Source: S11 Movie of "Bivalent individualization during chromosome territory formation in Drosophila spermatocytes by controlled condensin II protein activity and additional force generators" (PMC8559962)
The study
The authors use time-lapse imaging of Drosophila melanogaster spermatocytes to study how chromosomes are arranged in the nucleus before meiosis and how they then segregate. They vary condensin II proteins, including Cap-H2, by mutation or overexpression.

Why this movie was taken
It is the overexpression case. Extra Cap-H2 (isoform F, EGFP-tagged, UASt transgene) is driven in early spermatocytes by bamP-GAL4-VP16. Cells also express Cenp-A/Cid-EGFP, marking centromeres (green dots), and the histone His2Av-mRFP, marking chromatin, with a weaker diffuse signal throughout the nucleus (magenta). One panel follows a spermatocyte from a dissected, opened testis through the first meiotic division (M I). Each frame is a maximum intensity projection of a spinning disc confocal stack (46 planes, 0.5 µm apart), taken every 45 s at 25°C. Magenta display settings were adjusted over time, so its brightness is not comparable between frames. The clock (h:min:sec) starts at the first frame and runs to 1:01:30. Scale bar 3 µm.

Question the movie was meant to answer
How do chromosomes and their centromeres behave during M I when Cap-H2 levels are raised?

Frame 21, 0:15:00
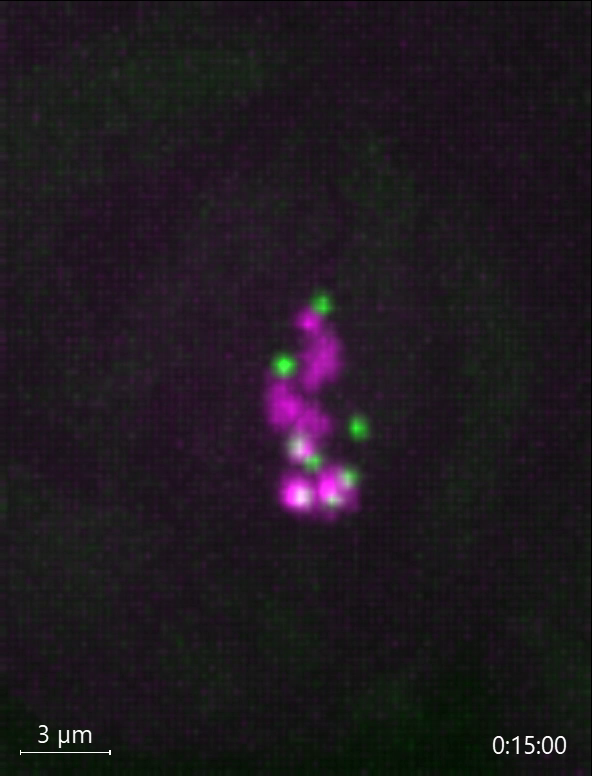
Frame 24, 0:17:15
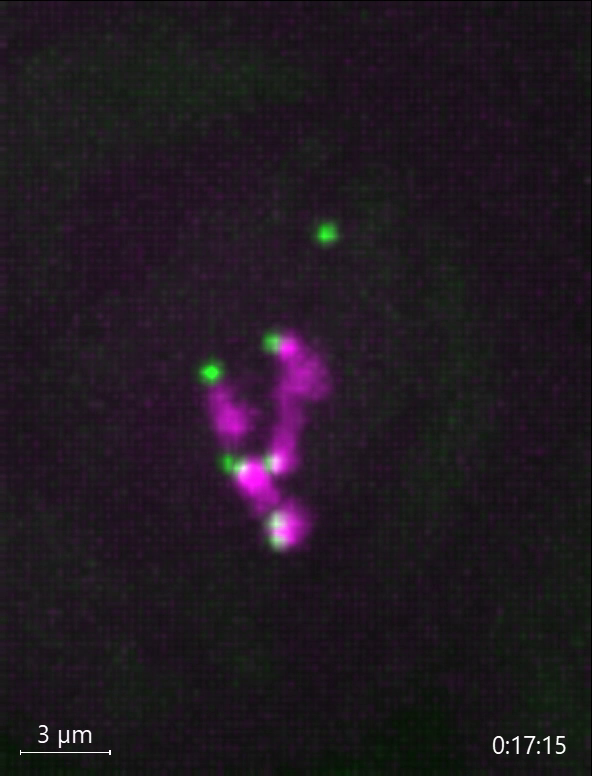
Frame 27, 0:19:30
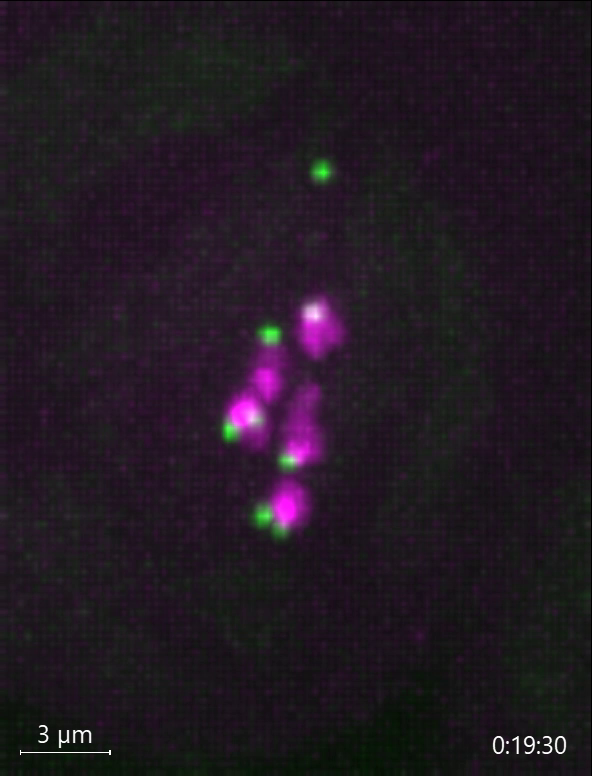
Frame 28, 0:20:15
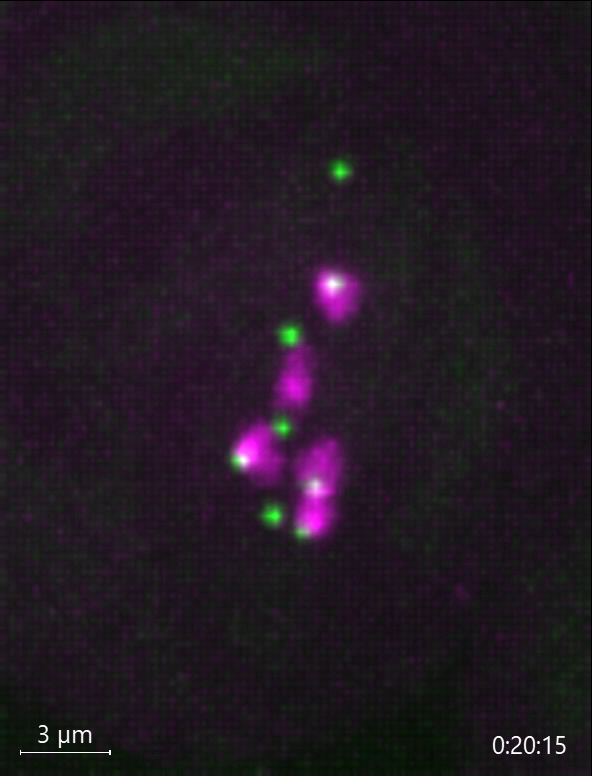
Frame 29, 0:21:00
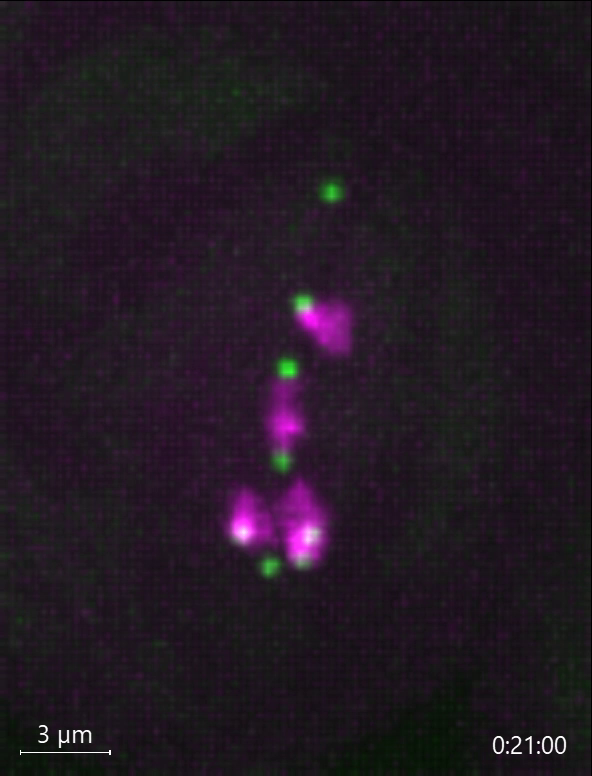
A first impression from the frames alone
Two large chromosomes stay joined by a stretching chromatin thread that gives way about 11 min before the bivalent splits. Seen: chromatin joins two centromeres from 0:13:30. They stretch from about 4 to 5.6 µm as the chromatin thins to a thread at 0:18:45, then a gap opens by 0:19:30 and reaches nearly 4 µm by 0:20:15, and the tapered tail rounds up. Inference: a load-bearing but weak connection fails under kinetochore pulling before anaphase. It could be residual conjunction or DNA entanglement that condensin II did not resolve. It briefly bi-orients the pair, so these two still reach opposite poles, unlike the other two autosomes.

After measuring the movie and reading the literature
Two "unpaired" chromosomes seem linked by a breaking thread
In one fly sperm-forming cell with extra condensin protein, where non-sex chromosomes are reported to be fully unpaired, two large ones appear joined by a chromatin strand that stretches and disappears about 10 minutes before the sex chromosomes separate.

No second cell and no z-stack is available, so the two tests that matter most, a repeat and exclusion of overlap in depth, could not be run. What follows rests on one pair in one cell.

Drosophila males pair homologs without crossovers, using special conjunction proteins. The source paper reports that raising Cap-H2 in early spermatocytes prevents autosomes from pairing: six univalents move independently and only the XY bivalent is normal, in 28 of 28 cells. In the published example, two large autosomes do not look independent.

From 0:13:30 they lie end to end, centromeres facing outward, with chromatin between. The centromeres go from 3.6 to 5.5 um apart by 0:18:45. The weakest point of the strand drops from 94 to 41 counts in the last two steps; empty background never passes 25. A residue remains at 0:19:30 and a gap of nearly 4 um is open at 0:20:15. The lower tail then shortens and the bodies move far apart, while the XY bivalent keeps its length and splits 10-11 minutes after the gap. The one control cell shows no such early parting.

Several measurements speak against a simple snapping tether. The centromeres come closer, 5.55 to 4.89 um, just as the strand is lost. The later speed-up is large or absent depending on the frames compared. Only the lower centromere moves before the break. Chromosomes that merely touch in projection score as connected as this pair does.

I think a weak physical link is more likely than not (about 0.65), because the strand is much longer than the later tail and keeps the same two ends. Load-bearing and mechanical failure are inference. Residual homologous conjunction and entanglement are both possible. The clump at 0:12:00-0:12:45 hides whether the link dates from prophase. The idea that it sent the pair to opposite poles is unsupported: chance does so half the time, and the fourth chromosomes did it without a visible link.

The paper does not mention the event, though two panels of Fig 8D fall on either side of it. Conjunction proteins were not examined there; later work found MNM dots on some of these univalents. Early loss of a large autosomal bivalent in prometaphase is known from cells given MNM late, and threads are known from Cap-H2 mutants and oocytes. This is a new example of a known kind. Stacks of the other 27 cells could decide it.

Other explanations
(1) Projection overlap of trailing arms of independent univalents (about 0.35). For: maximum projection, crowded column, the paper's score of independent univalents, and non-partner neighbours that score just as connected. Against: the strand lies between the same two bodies with centromeres outward, dims as they part, spans 4.5-5.5 um against a later tail of 1.6-1.9 um, and the tail shortens on loss.

(2) A link newly formed in the clump at f17-18, not left from prophase. For: three autosomes adjoin in the right-hand group and at f13 J2-A (81) exceeds J1-J2 (51). Against: an elongated body with two centromeres at f14-16 (valley 93-134). Unresolved.

(3) Enzymatic release (topoisomerase II, early separase) rather than pulling apart: not tested. General early separase activity is unlikely because XY holds about 10 more minutes.

(4) Drift, display scaling or bleaching: rejected; background is steady at 27-31 counts in f19-30 and XY length is constant.

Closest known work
Nearest: PMC6538143 (opened in passages). In cells given MNM late, one large autosomal bivalent, or all, split early in prometaphase I while XY holds. Same stage and outcome; other genotype, and no thinning thread in the passages read.

PMC5957430 (opened in passages): in mnm mutants some bivalents intact at NEBD become univalents by the start of prometaphase B. Earlier, other genotype.

PMC2562520 (opened in passages): Cap-H2 loss gives homologous and heterologous threads and anaphase I bridges; a chr4-heterolog thread occurs even in wild type. Fixed cells, opposite Cap-H2 change.

PMC2615114 (opened in passages): heterochromatic threads join achiasmate homologs in prometaphase I oocytes. Other sex.

PMC9359577 (opened in passages): MNM-EGFP dots sometimes persist on autosomal univalents under Cap-H2 overexpression; no thread in the passages read.

PMC4207608 (abstract only): Top2 knockdown leaves heterochromatic regions unseparated in oocytes.

Left as new: only that such a link may occur in a Cap-H2 overexpressing spermatocyte, in one cell.

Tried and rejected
Drift, bleaching or display scaling as the cause: rejected. Tracing the pair back to prophase: failed at f17-18, one clump with crossing centromeres. A connection score to single out the pair: failed, non-partner neighbours score as high. A clean sevenfold speed-up after the break, which I first drew from f19-25 against f27-33: withdrawn, since f22-26 gives 0.6 and f25-26 gives 1.4 um/min. Thread width at f26-28: not usable, XY bivalent in the profile. The minimum-cost path misread f21 (wrong lower centromere, 5.09 um). Identifying the pair as chr2, chr3 or mixed: not possible with these markers.

